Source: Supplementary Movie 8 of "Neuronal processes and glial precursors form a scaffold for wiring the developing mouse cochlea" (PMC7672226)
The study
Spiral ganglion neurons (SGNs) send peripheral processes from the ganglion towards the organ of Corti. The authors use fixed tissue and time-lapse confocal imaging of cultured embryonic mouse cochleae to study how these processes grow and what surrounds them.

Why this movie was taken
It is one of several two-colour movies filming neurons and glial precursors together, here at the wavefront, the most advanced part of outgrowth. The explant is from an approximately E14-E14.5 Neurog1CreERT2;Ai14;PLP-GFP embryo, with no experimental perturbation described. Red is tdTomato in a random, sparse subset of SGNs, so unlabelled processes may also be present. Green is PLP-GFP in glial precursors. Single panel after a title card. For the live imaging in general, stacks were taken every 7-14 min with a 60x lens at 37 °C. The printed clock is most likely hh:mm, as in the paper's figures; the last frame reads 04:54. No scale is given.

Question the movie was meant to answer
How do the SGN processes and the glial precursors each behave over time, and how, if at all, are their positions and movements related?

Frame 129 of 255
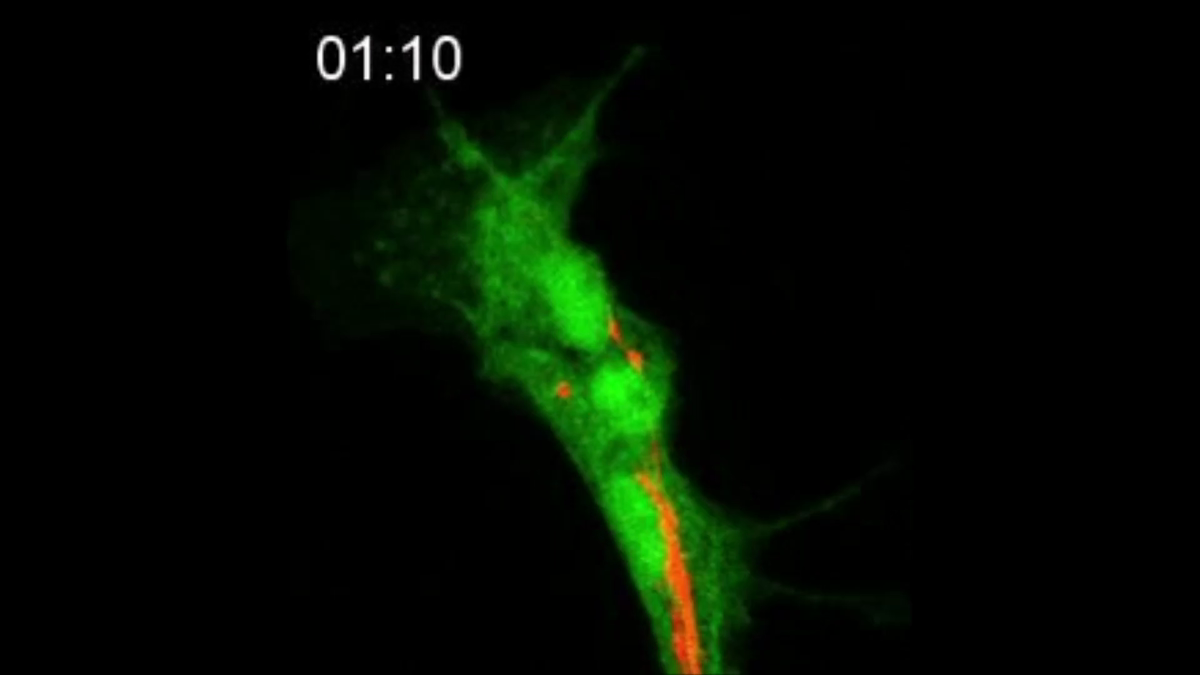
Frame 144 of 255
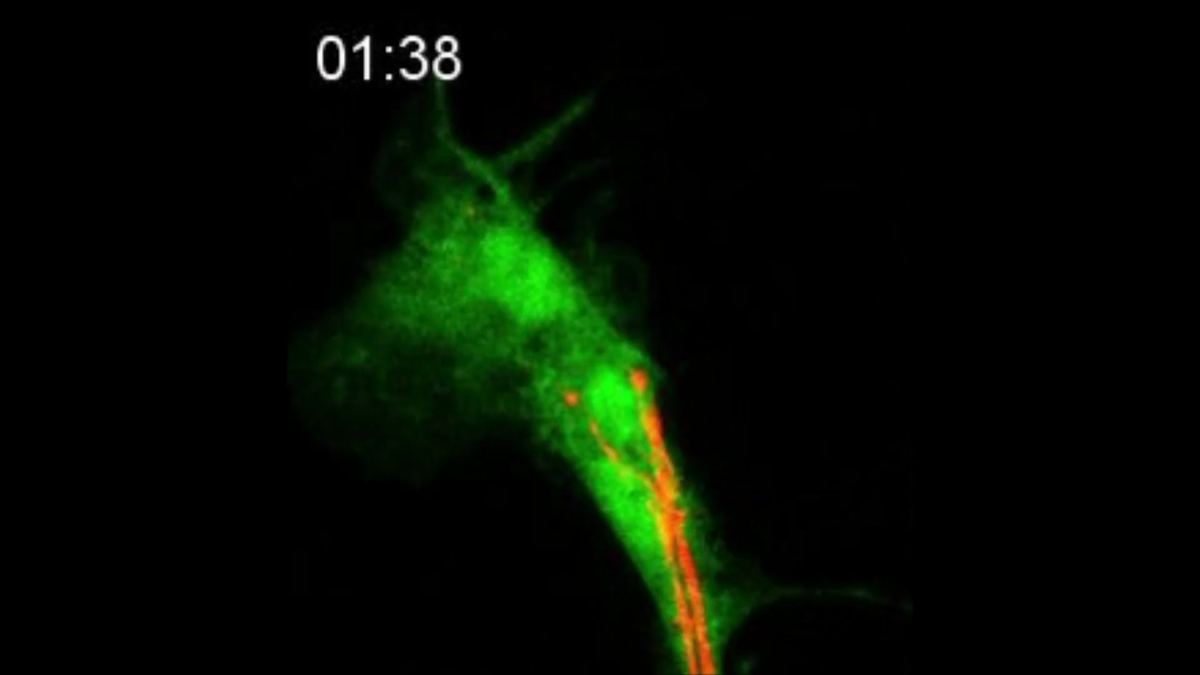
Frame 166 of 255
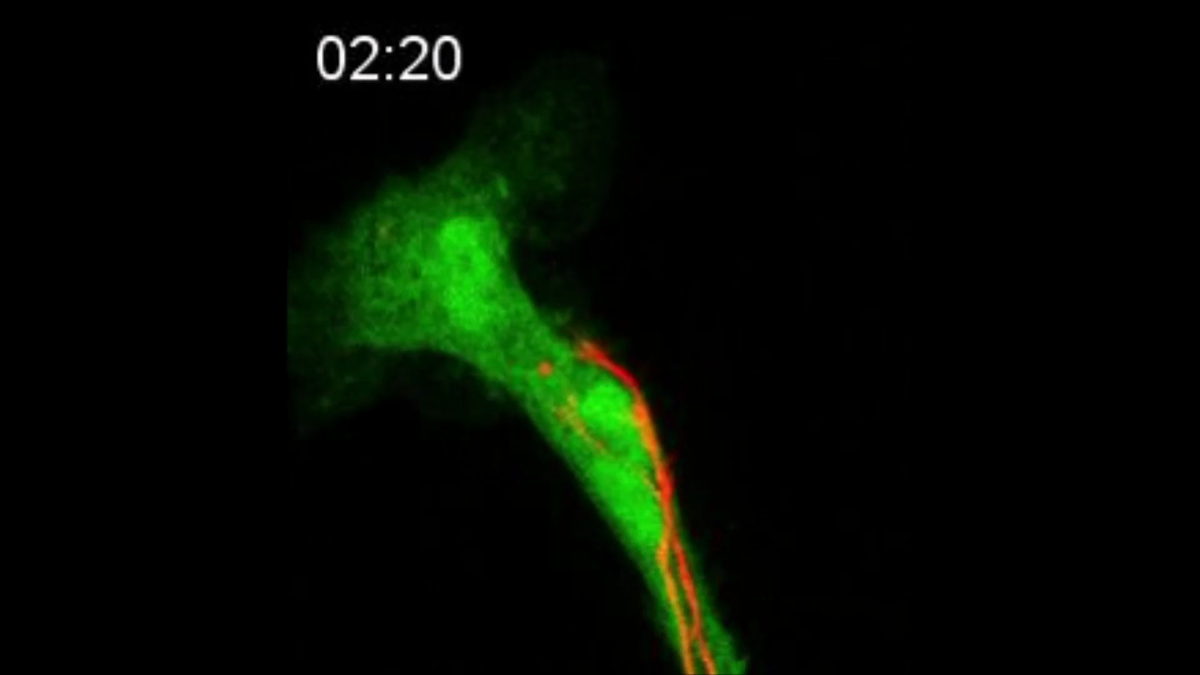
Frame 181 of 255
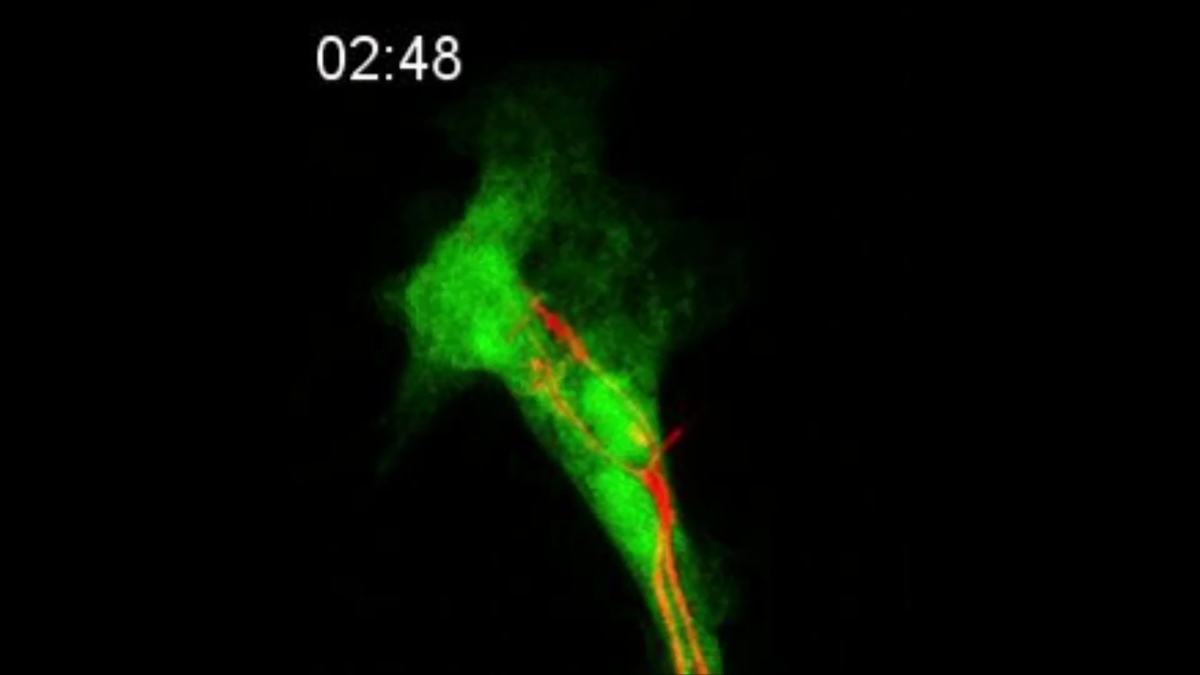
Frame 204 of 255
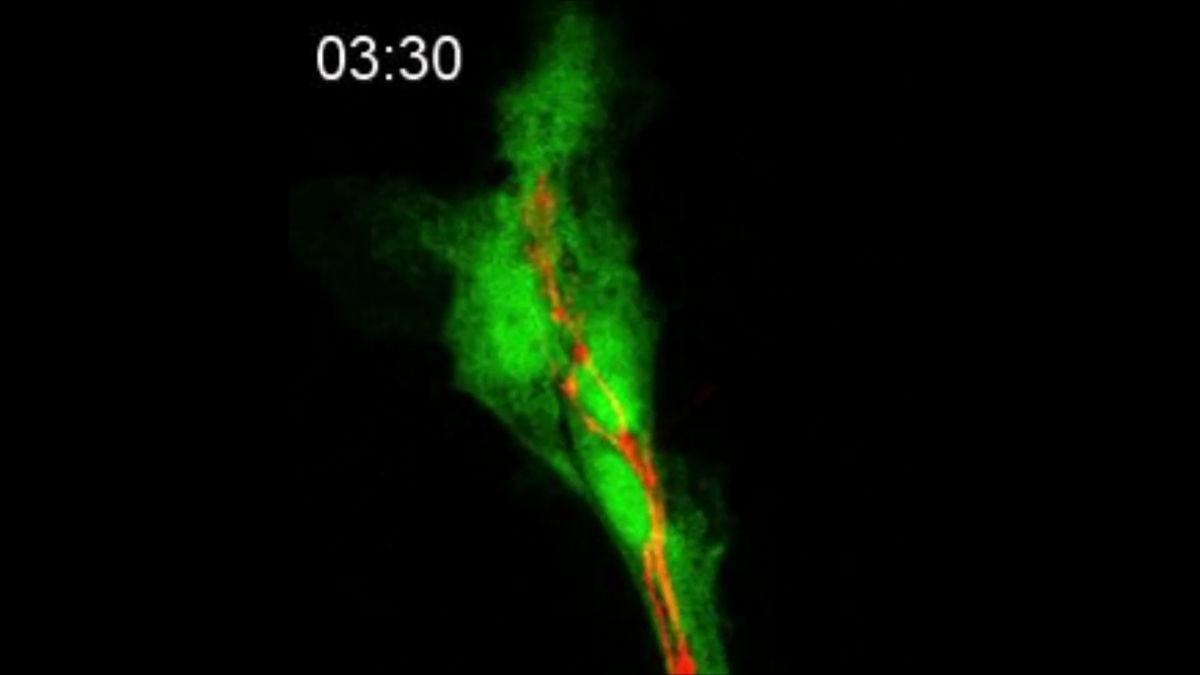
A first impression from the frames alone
Foremost glial cell loses forward polarity while the neurite is away and regains it as the neurite returns. Seen: while the neurite tip lies along the foremost glial body (frames 91-121), that cell keeps a forward process. As the tip withdraws (129-144), the cell spreads a broad sideways and rearward sheet and its body moves sideways (to 166). As the tip returns to its base (181) and passes it (192-204), the outer sheet withdraws, the body swings back to the shared track and one thick leading process surges forward. Known: axonal signals such as neuregulin can polarise Schwann precursors in other nerves. Inference: the neurite tip may steer glia that lie ahead of it, so guidance could run both ways. Caveats: forward spikes persist early in the retraction, a dim forward sheet exists before contact returns, and this is one cycle with unlabelled neurites possible.

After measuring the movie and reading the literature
Leading glial cell turns sideways, then forward again
In one cycle in one movie, the front glial cell of a growing cochlear nerve spread sideways while the labelled nerve fibre was withdrawn and pointed forward again around its return, but the order of events does not show that the fibre steers the glia.

At the front of a growing cochlear nerve bundle sits a glial precursor, with a labelled nerve process reaching to it. The first reader saw this cell spread sideways while the process was away and turn forward on its return, and proposed that the nerve tip steers the glia. That proposal needs a cut axon, blocked ErbB signalling or full labelling of nerve processes. None is available, so cause is untested in either direction.

The shape change is real, but it is one cycle of one cell. Its nucleus moved about 130 pixels left between 56 and 140 minutes and then partly returned, while the next nucleus stayed near its place. An index of green signal ahead against green to the left was negative at 6 of 8 time points with the labelled tip behind the nucleus, and at 3 of 14 with it ahead. The tip also fell behind one time step before the sideways phase became clear. These facts favour the first reader.

The return half does not. Forward green area grew from about 10,000 pixels at 126 minutes to 17,000 at 140 and 21,000 at 154, with the tip still 99 and 74 pixels behind the nucleus. The tip had itself begun to advance, so the order of onset is open, and the measured restart depends on the axis chosen. A new sideways sheet appeared at 210-224 minutes with the tip well ahead. The lag analysis gives no consistent leader. Part of the later forward column probably belongs to a second glial cell, with the neurite in the seam between them; this is inferred from a projection in which all glia are green.

The full event was seen in 0 of 4 other two-colour movies, by eye on sampled frames. In Movie 7 the glial cell lost its forward process while the thin neurite tip stayed out. In Movie 9 the glial end re-extended ahead of the withdrawn tip. In Movie 10 elongated glia lie ahead of labelled processes, and in Movie 11 a sideways sheet forms beside labelled processes. Unseen processes could be present in any of them.

The paper shows no Movie 8 frames and measures neurites, not glial polarity. It reports growth in tandem, often glia first, and states that neurite-guided glial migration may run alongside. Regenerating zebrafish nerves show related mutual dependence.

I conclude that this is loosely coupled, exploratory glial protrusion, about 55% likely. What is left as new is a description of one turn; the steering idea is already in print as a possibility.

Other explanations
1. Neurite tip steers the glia ahead of it (first reader), about 15%. For: 6 of 8 against 3 of 14; tip withdraws one step before the sideways phase. Against: forward sheet returns before the tip is level; 3 sideways time points with the tip ahead; counter-examples in 4 of 4 other movies. Missing test: axon cut or ErbB block with all neurites labelled.
2. The forward process changes owner: second cell supplies much of it, about 20% as the main account. For: column continuous with the second nucleus, neurite in the seam. Against: the lead cell also seems to send a bright forward process at 168-196 min; borders are unresolved in an all-green projection. Missing test: single-cell glial label or the raw z-stack.
3. Artefact (drift, focus, clipping, projection), about 10%. For: clipping at left and top edges. Against: second nucleus stays within 28 px in x while the lead nucleus moves about 130 px; index holds at three thresholds.

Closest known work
Nearest: PMC7672226 (source, opened). Same tissue, coupled glia/neurite advance and retraction, reciprocal guidance proposed. What is left as new: only the description of one lead glial cell turning sideways and back in Movie 8.
PMC4214607 (opened, selected passages): zebrafish lateral line regeneration; proximal Schwann cells extend only after pioneering axons cross the gap, distal denervated ones show more motility and exploratory protrusion; authors call axons and Schwann cells mutually dependent. Differs: injury, fish.
PMC3241675 (opened, selected passages): ErbB/NRG1 type III needed for Schwann cell colonisation of sympathetic axons. Differs: population level, not single-cell polarity ahead of a tip.
PMC3522601 (not opened, abstract only): isolated cultured Schwann cells switch spontaneously among three motile phenotypes. PMC3445819, PMC4457030 (not opened, abstracts only): Schwann cell migration along axons; Schwann cell response to axon loss.

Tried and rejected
Lag correlation as proof of direction: rejected (22 autocorrelated points, one cycle, sign depends on threshold and axis). Single fixed axis: rejected after a check showed the restart time depends on it. My first-draft statement that Movie 7 glia advanced while the labelled neurite was withdrawn: corrected; the automatic tip there missed a thin neurite tip that stays extended through at least 105 min, and the forward glial process belongs mainly to a neighbour. First-draft tip value at 0 min (+62) corrected to +73. Automatic Movie 9 tip at 120 min and glial front at 170 min not used. Movie 7 brightness drops at about 03:45, so later frames not used. Whole-field drift rejected. Searches found no report of this exact event.

